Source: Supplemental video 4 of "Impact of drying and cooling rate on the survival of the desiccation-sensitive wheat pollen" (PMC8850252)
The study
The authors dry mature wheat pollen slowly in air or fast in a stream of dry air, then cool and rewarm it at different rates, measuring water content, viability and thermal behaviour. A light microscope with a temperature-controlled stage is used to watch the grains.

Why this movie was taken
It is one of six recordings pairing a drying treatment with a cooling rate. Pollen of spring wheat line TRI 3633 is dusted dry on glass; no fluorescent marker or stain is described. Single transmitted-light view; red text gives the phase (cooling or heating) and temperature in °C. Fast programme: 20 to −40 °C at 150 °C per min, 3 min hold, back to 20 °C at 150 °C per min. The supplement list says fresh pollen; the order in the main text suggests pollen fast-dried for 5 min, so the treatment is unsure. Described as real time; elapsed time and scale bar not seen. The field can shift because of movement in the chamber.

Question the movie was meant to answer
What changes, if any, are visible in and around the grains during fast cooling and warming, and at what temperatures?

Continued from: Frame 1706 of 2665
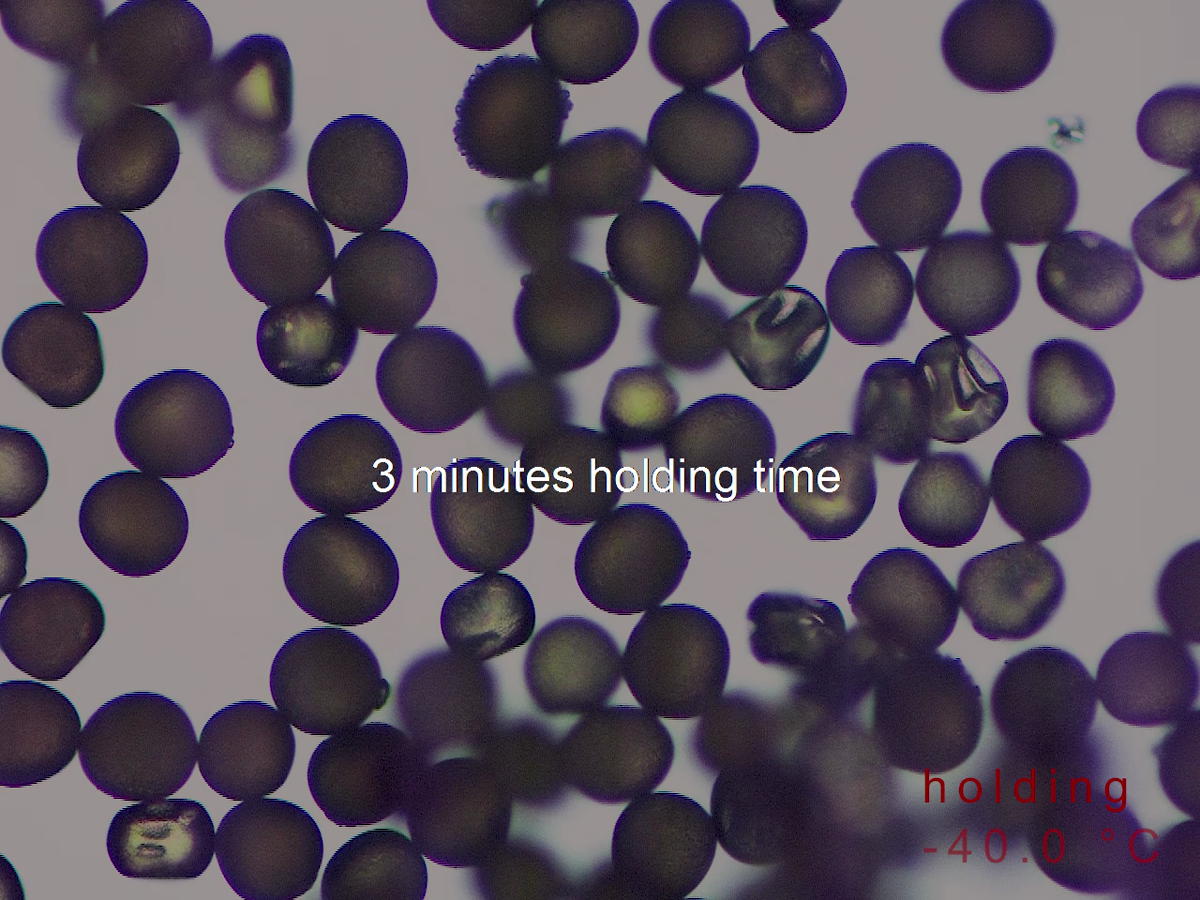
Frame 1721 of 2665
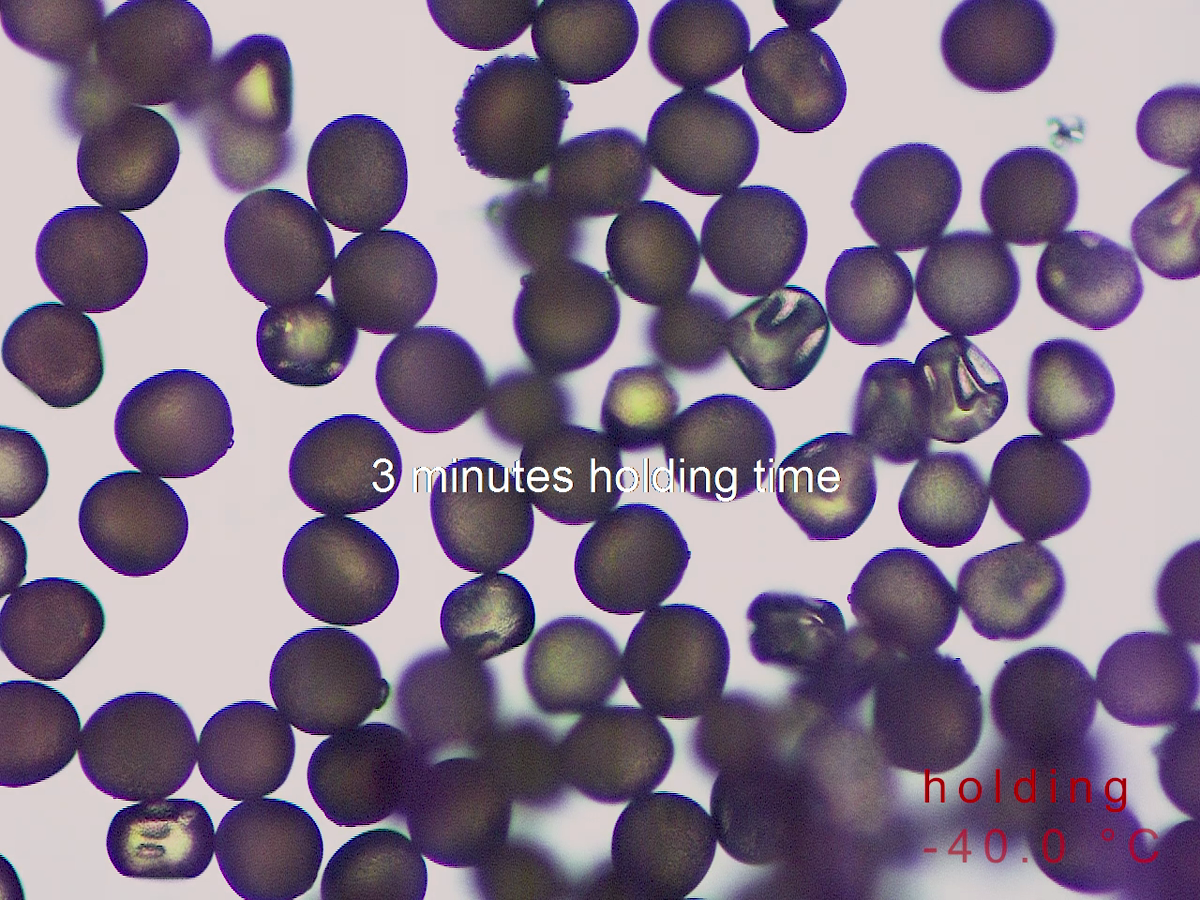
The pollen grains show no new freezing, melting or change of shape at −40 °C; the whole picture brightens as the video's fade ends. With the glass now bright again, most plump grains still stay brown and dull, so their darkness belongs to the cells and fits ice that has lasted through the hold. The creased grains and several paler plump ones still pass light through their centres, and none has lost volume.

The beads ringing one grain, the small wall bumps on others and the crystal cluster on the glass also hold their size, so vapour exchange is too slow to detect over this stretch.

This clear view is the frozen reference for warming. Grains containing ice should clear as it melts, probably somewhat below 0 °C because of their solutes. A pale grain that darkens first would instead suggest water that stayed liquid or glassy until now and crystallised once warming made it mobile.

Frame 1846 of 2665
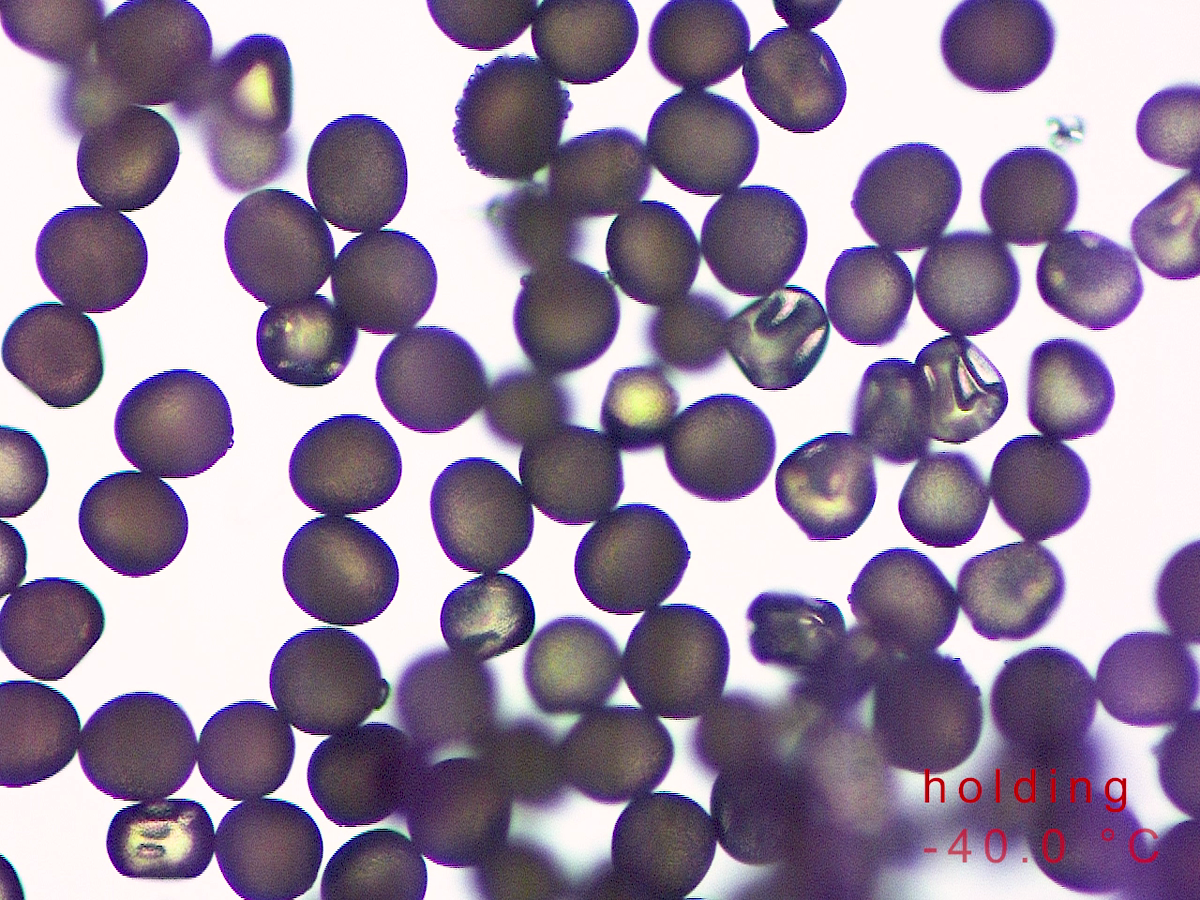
The pollen grains neither freeze nor thaw visibly over this stretch, and the sorting into dull and paler grains holds at −40 °C. Earlier in the hold, most plump grains darkened within a similar number of frames; now, after the hidden wait, not one of the remaining pale or creased grains changes. If they were just slow members of the same supercooled population, an occasional late freezing would be likely, so low freezable water or a very viscous, near-glassy cytoplasm becomes somewhat more plausible. They are few, though, and a low nucleation rate could also give this quiet.

The dull grains stay full and unbroken, as expected if their ice and the stiff sap between its crystals barely rearrange at this temperature. The frost beads, wall bumps and crystal cluster on the glass also keep their size, so their growth during the hidden hold was probably slow, or has since stopped as spare vapour ran out.

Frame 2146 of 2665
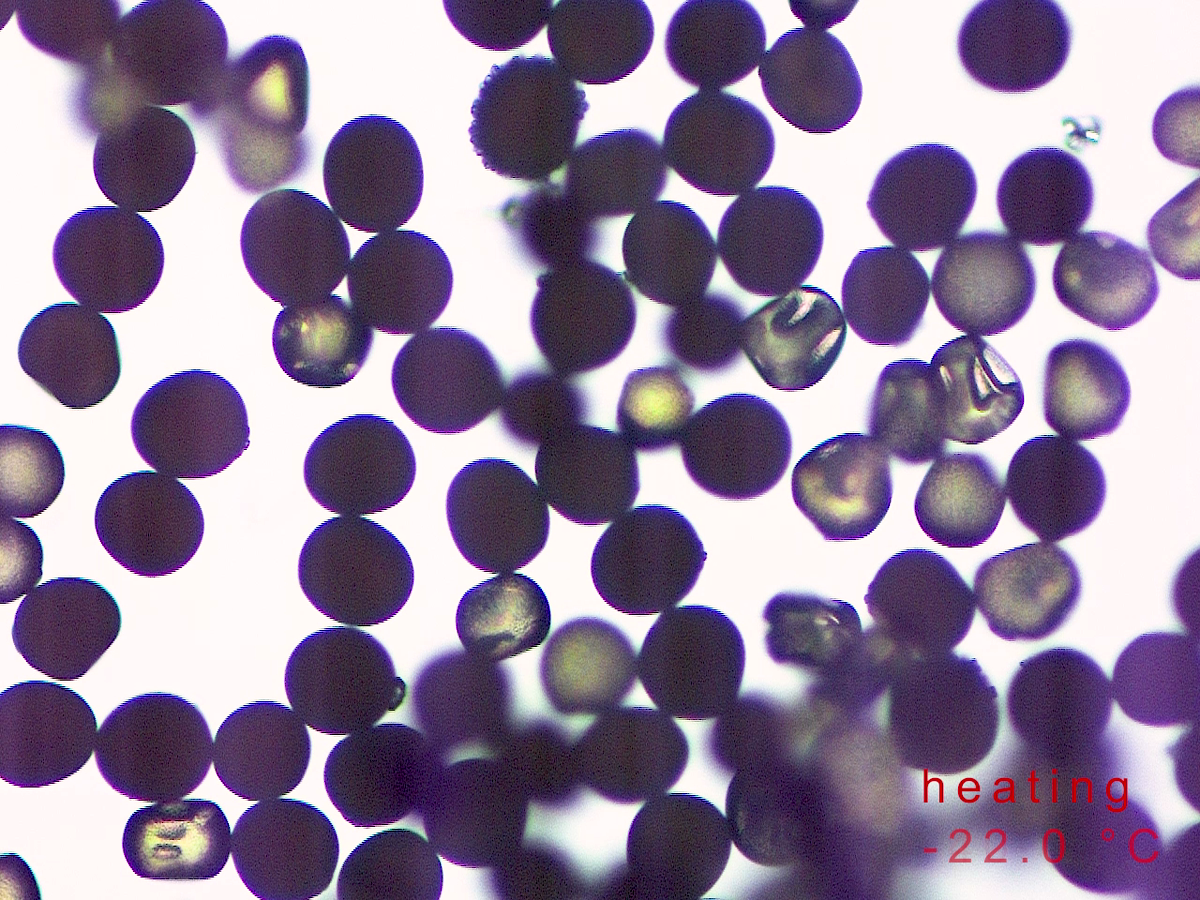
Ice inside the pollen grains is probably coarsening as they warm. The plump grains that dulled during the hold barely change until about −30 °C by the caption, reach roughly two-fifths of their extra darkening by −27 °C and turn almost black by −22 °C while the glass stays bright. They do so over a few degrees and in a definite order: grains that froze last darken first, and those that froze earliest darken last. That suggests that temperature and each cell's own composition set the change, as if it frees a stiff, sugar-rich sap, and not a chance nucleation. As the sap loosens, very fine crystals can merge or grow at the expense of smaller ones until they scatter light strongly. Water trapped unfrozen in the viscous sap may also be joining them, especially in the late-freezing grains, which had dulled less completely.

Grains that never dulled, creased or plump, do not darken, which strengthens the case for little freezable water in them. The blackened grains stay full and unbroken; coarsening could be damaging membranes inside, unseen. Outside, the frost persists.

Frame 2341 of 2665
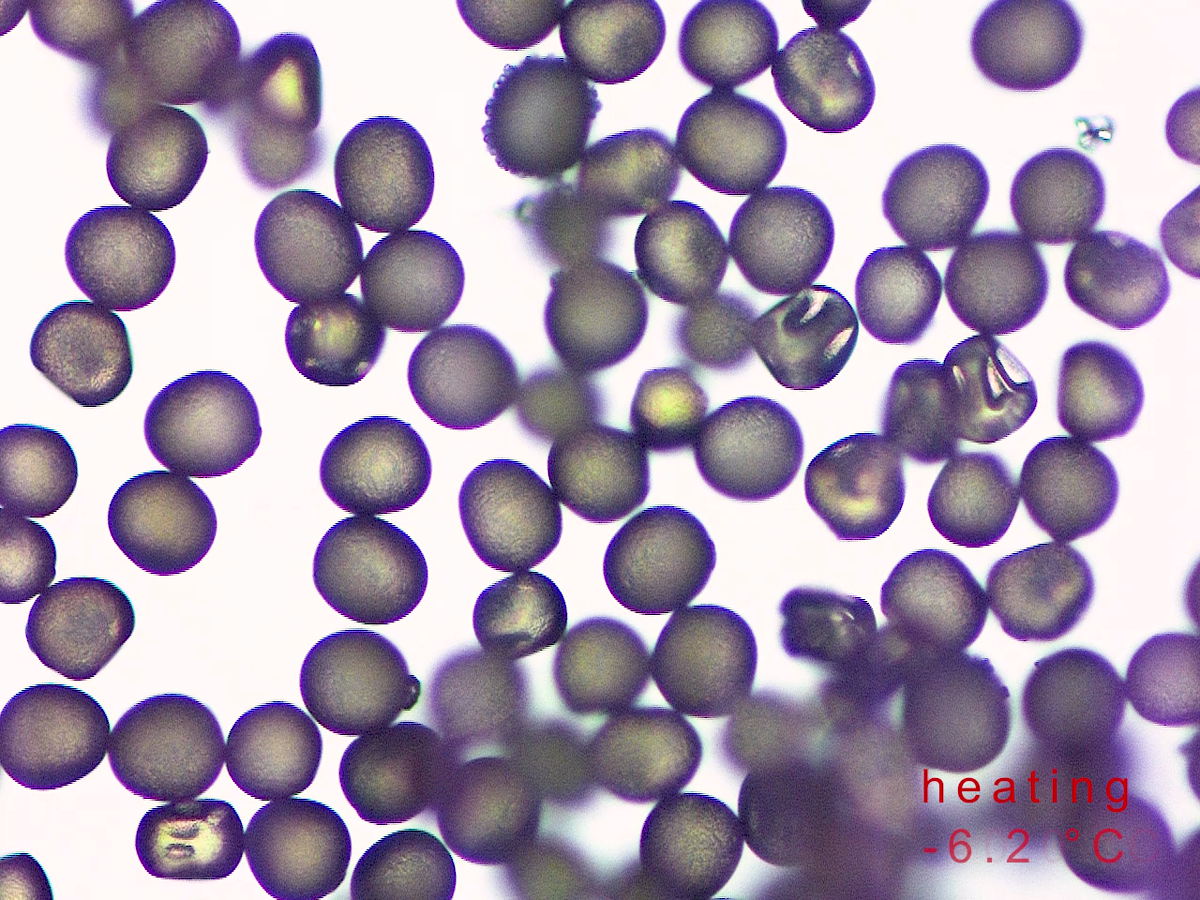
Ice inside the pollen grains is melting at captions well below 0 °C. The blackened grains stay nearly black until about −14 °C, a few lighten by −11 °C, about half the brightness is back by −8.6 °C, and by −6.2 °C almost all pass light again and show a granular texture, probably from starch. In solute-rich sap, ice dissolves progressively as warming shifts its balance with the remaining liquid, so scattering fades over several degrees. Ice that appeared only at a caption of −40 °C but disappears here supports deep supercooling earlier.

Grains clear at different temperatures even when touching, and the order mirrors freezing: those that froze last, including the mottled, dented grain, clear first, while the frost-ringed grain and others among the earliest to freeze lag. Drier cells with more concentrated sap would both freeze later and melt sooner, so a spread in water content probably explains both, though local heating differences could contribute. The frost beads and the crystals on the glass persist, as expected of nearly pure ice.

Grains that stayed pale never blackened or cleared, which weakens the hidden-ice idea for them. Thawed grains remain full and unbroken, but their membranes may still be damaged.

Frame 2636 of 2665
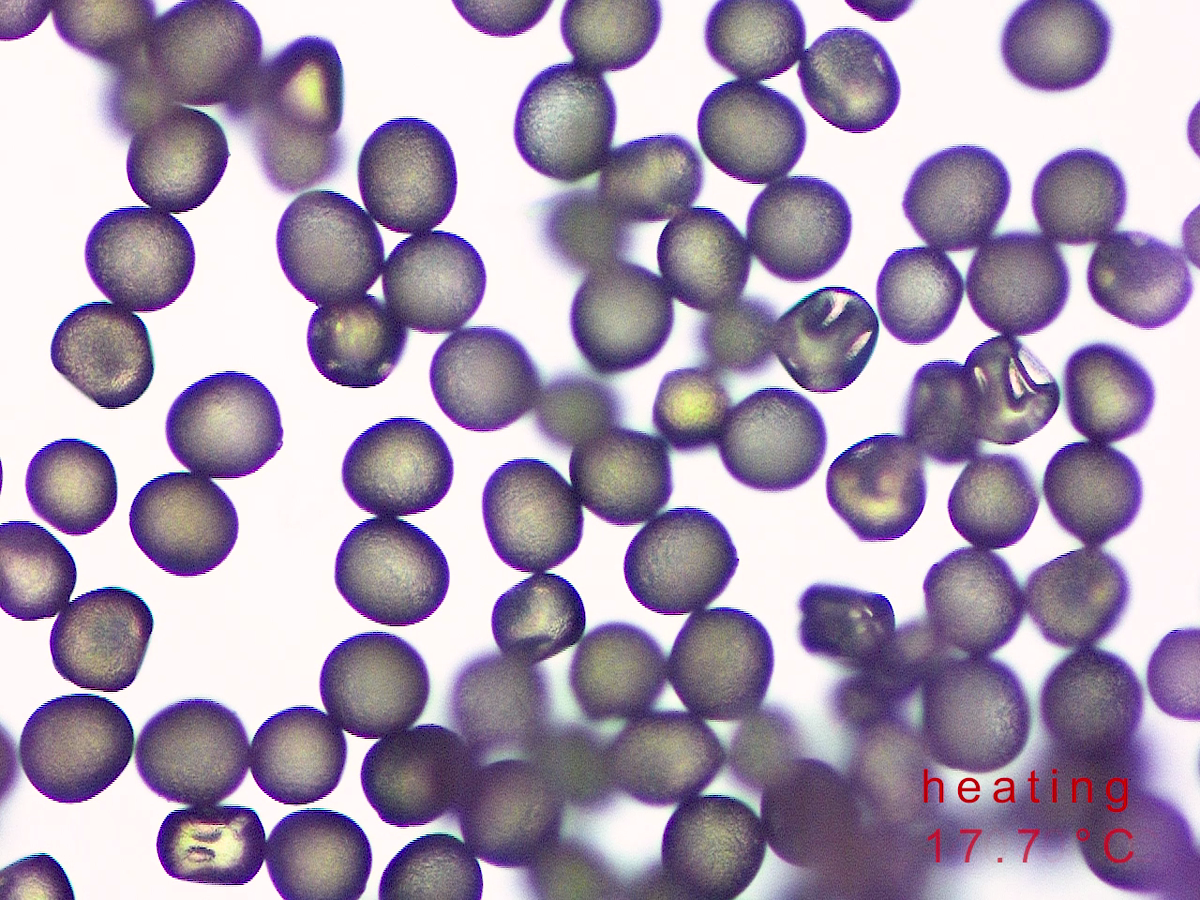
The last ice melts, and the pollen grains return to 17.7 °C whole. The lagging frost-ringed grain had begun to lighten by −6.2 °C and is clear and granular by about 2 °C. On the glass, the crystal cluster becomes a faint round droplet already at a caption of −3.5 °C and then vanishes by evaporation. Frost from vapour should melt at 0 °C, so the captions probably read several degrees low during warming, or solutes were present. In fresh pollen under the same programme, recorded separately, wall frost collapses into water at captions of −14 to −10 °C, which favours a caption error. The grains' melting temperatures carry that uncertainty.

The large bead on one grain also rounds into a droplet, then shrinks away by 9.6 °C. The frost fringe melts by about 5 °C, and a smooth neck, probably of meltwater, forms where that grain touches its neighbour and remains. The rest of the water probably evaporated or was absorbed. A smaller wall bump on another plump grain persists, so it was not frost; it may be the pore or debris.

Creased grains keep their folds, and no thawed grain bursts or collapses. Cell contents leaking into the neck cannot be excluded, and membrane damage and viability remain unknown.

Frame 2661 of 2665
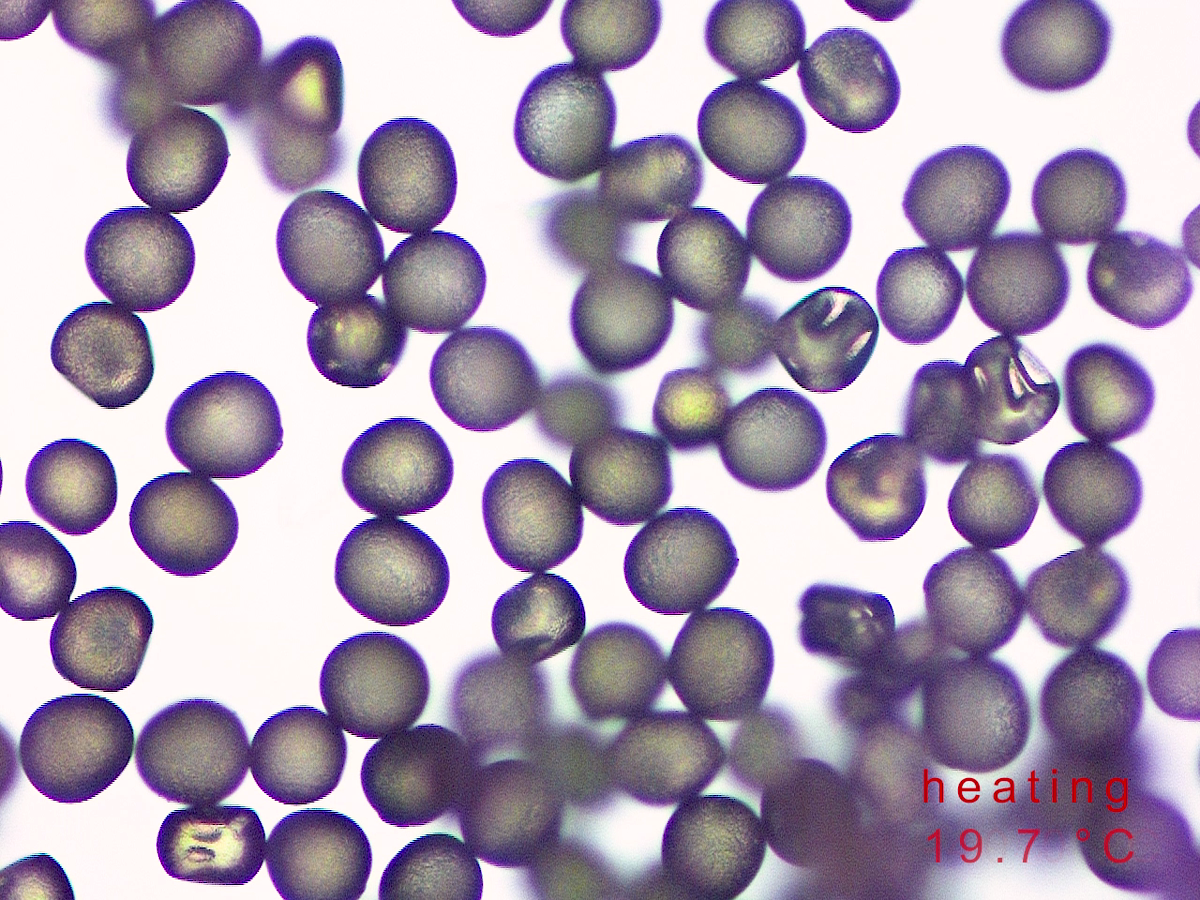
The pollen grains end the run with intact walls, but this last stretch adds no evidence about them: the caption climbs from 17.7 to 19.7 °C over one held camera picture. That picture shows plump grains with a granular texture, creased grains with their folds, the small wall bump on one plump grain, and the neck joining the once-frosted grain to its neighbour. In dry air, even a grain with a torn plasma membrane could look whole, because the exine holds its shape and little surrounding water draws its contents out.

Across the run, most plump grains probably supercooled, froze one by one during the −40 °C hold, darkened further on warming and cleared at captions below 0 °C. These flash-dried grains therefore kept substantial freezable water, so five minutes of fast drying was too brief to remove it from most cells. The creased grains and a few plump ones stayed quiet, which fits lower water content. Only a viability or germination test could show which cells survived.

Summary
Wheat pollen grains are separate compartments of sugar- and starch-rich cytoplasm inside a tough exine, so their response depends on how much freezable water each holds and whether a crystal nucleus forms. The title card identifies these grains as flash-dried. From 17.8 °C (frame 181) to −40 °C (frame 1006), none visibly froze, so the wetter grains probably supercooled. About 10 s into the hold, plump grains began to turn dull (7 of about 50 by frame 1316, 33 by frame 1456, three more by frame 1581), consistent with intracellular ice nucleating grain by grain. The hold is cut around frames 1646–1661; by the time the view returned, at least two more grains had dulled and frost had grown outside some.

On warming, dull grains turned nearly black between captions of about −30 and −22 °C (by frame 2146), probably through ice coarsening or further crystallisation. They cleared mainly between −11 and −6 °C (by frame 2341), the last by about 2 °C. Grains that froze last darkened and cleared first. About a quarter of the grains, creased and some plump, never changed. Walls were intact at the end (frame 2661). The camera gave roughly one picture per second, so some fade frames and the last stretch only repeat a still.

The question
The movie answers the visible part fairly clearly. Fast cooling itself produced no visible change down to a caption of −40 °C (frames 181–1006). Most plump grains then darkened during the hold (frames 1261–1581, and a few in the cut), and frost appeared on some walls and on the glass (from about frame 1336). Warming brought strong blackening by −22 °C (frame 2146), clearing mainly from −11 to −6 °C (frame 2341), and melting of frost from a caption of −3.5 °C (frame 2376), leaving a water neck between two grains.

Temperatures are less certain than they look. Frost on the glass should melt at 0 °C, so captions probably read several degrees low on warming. Flash-dried grains in the slow-cooling recording already darken by −32 to −34 °C, so grains here may have lagged behind the caption on cooling too. Ice is inferred from light scattering, the hold is cut, and viability is not shown. In the paired recordings with the same programme, nearly all plump fresh grains dull and blacken, whereas air-dried grains show no such darkening in the frames sampled, which supports water content as the controlling variable.

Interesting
1. Touching grains froze at different times, and some never visibly froze. Each grain probably nucleates alone, with its wall a poor path for ice. Touching grains did freeze slightly closer in time than shuffled ones, though not convincingly, so slow seeding is not excluded. Test: record freezing times in isolated and touching grains of known water content, with and without seeded frost.

2. The order of freezing predicted the order of blackening and clearing on warming. A spread in water content would explain all three, with drier cells freezing later and melting sooner. The ordering is clear, its cause only probable. Recrystallisation or late freezing of trapped sap could make rewarming a damaging step. Test: cryo-electron microscopy or X-ray diffraction before and after blackening, with viability after faster or slower warming.

3. Many thawed grains look more granular than at the start, while their width changed by only 1–2%, as it also did in grains that never darkened. Any water loss was therefore too small to see, unlike the slow-cooled flash-dried grains, some of which visibly collapsed on rewarming. Ruptured membranes may still have let contents mix; confidence is low, since focus also alters texture. Test: assay membrane integrity and germination in the same grains after matched-focus imaging.

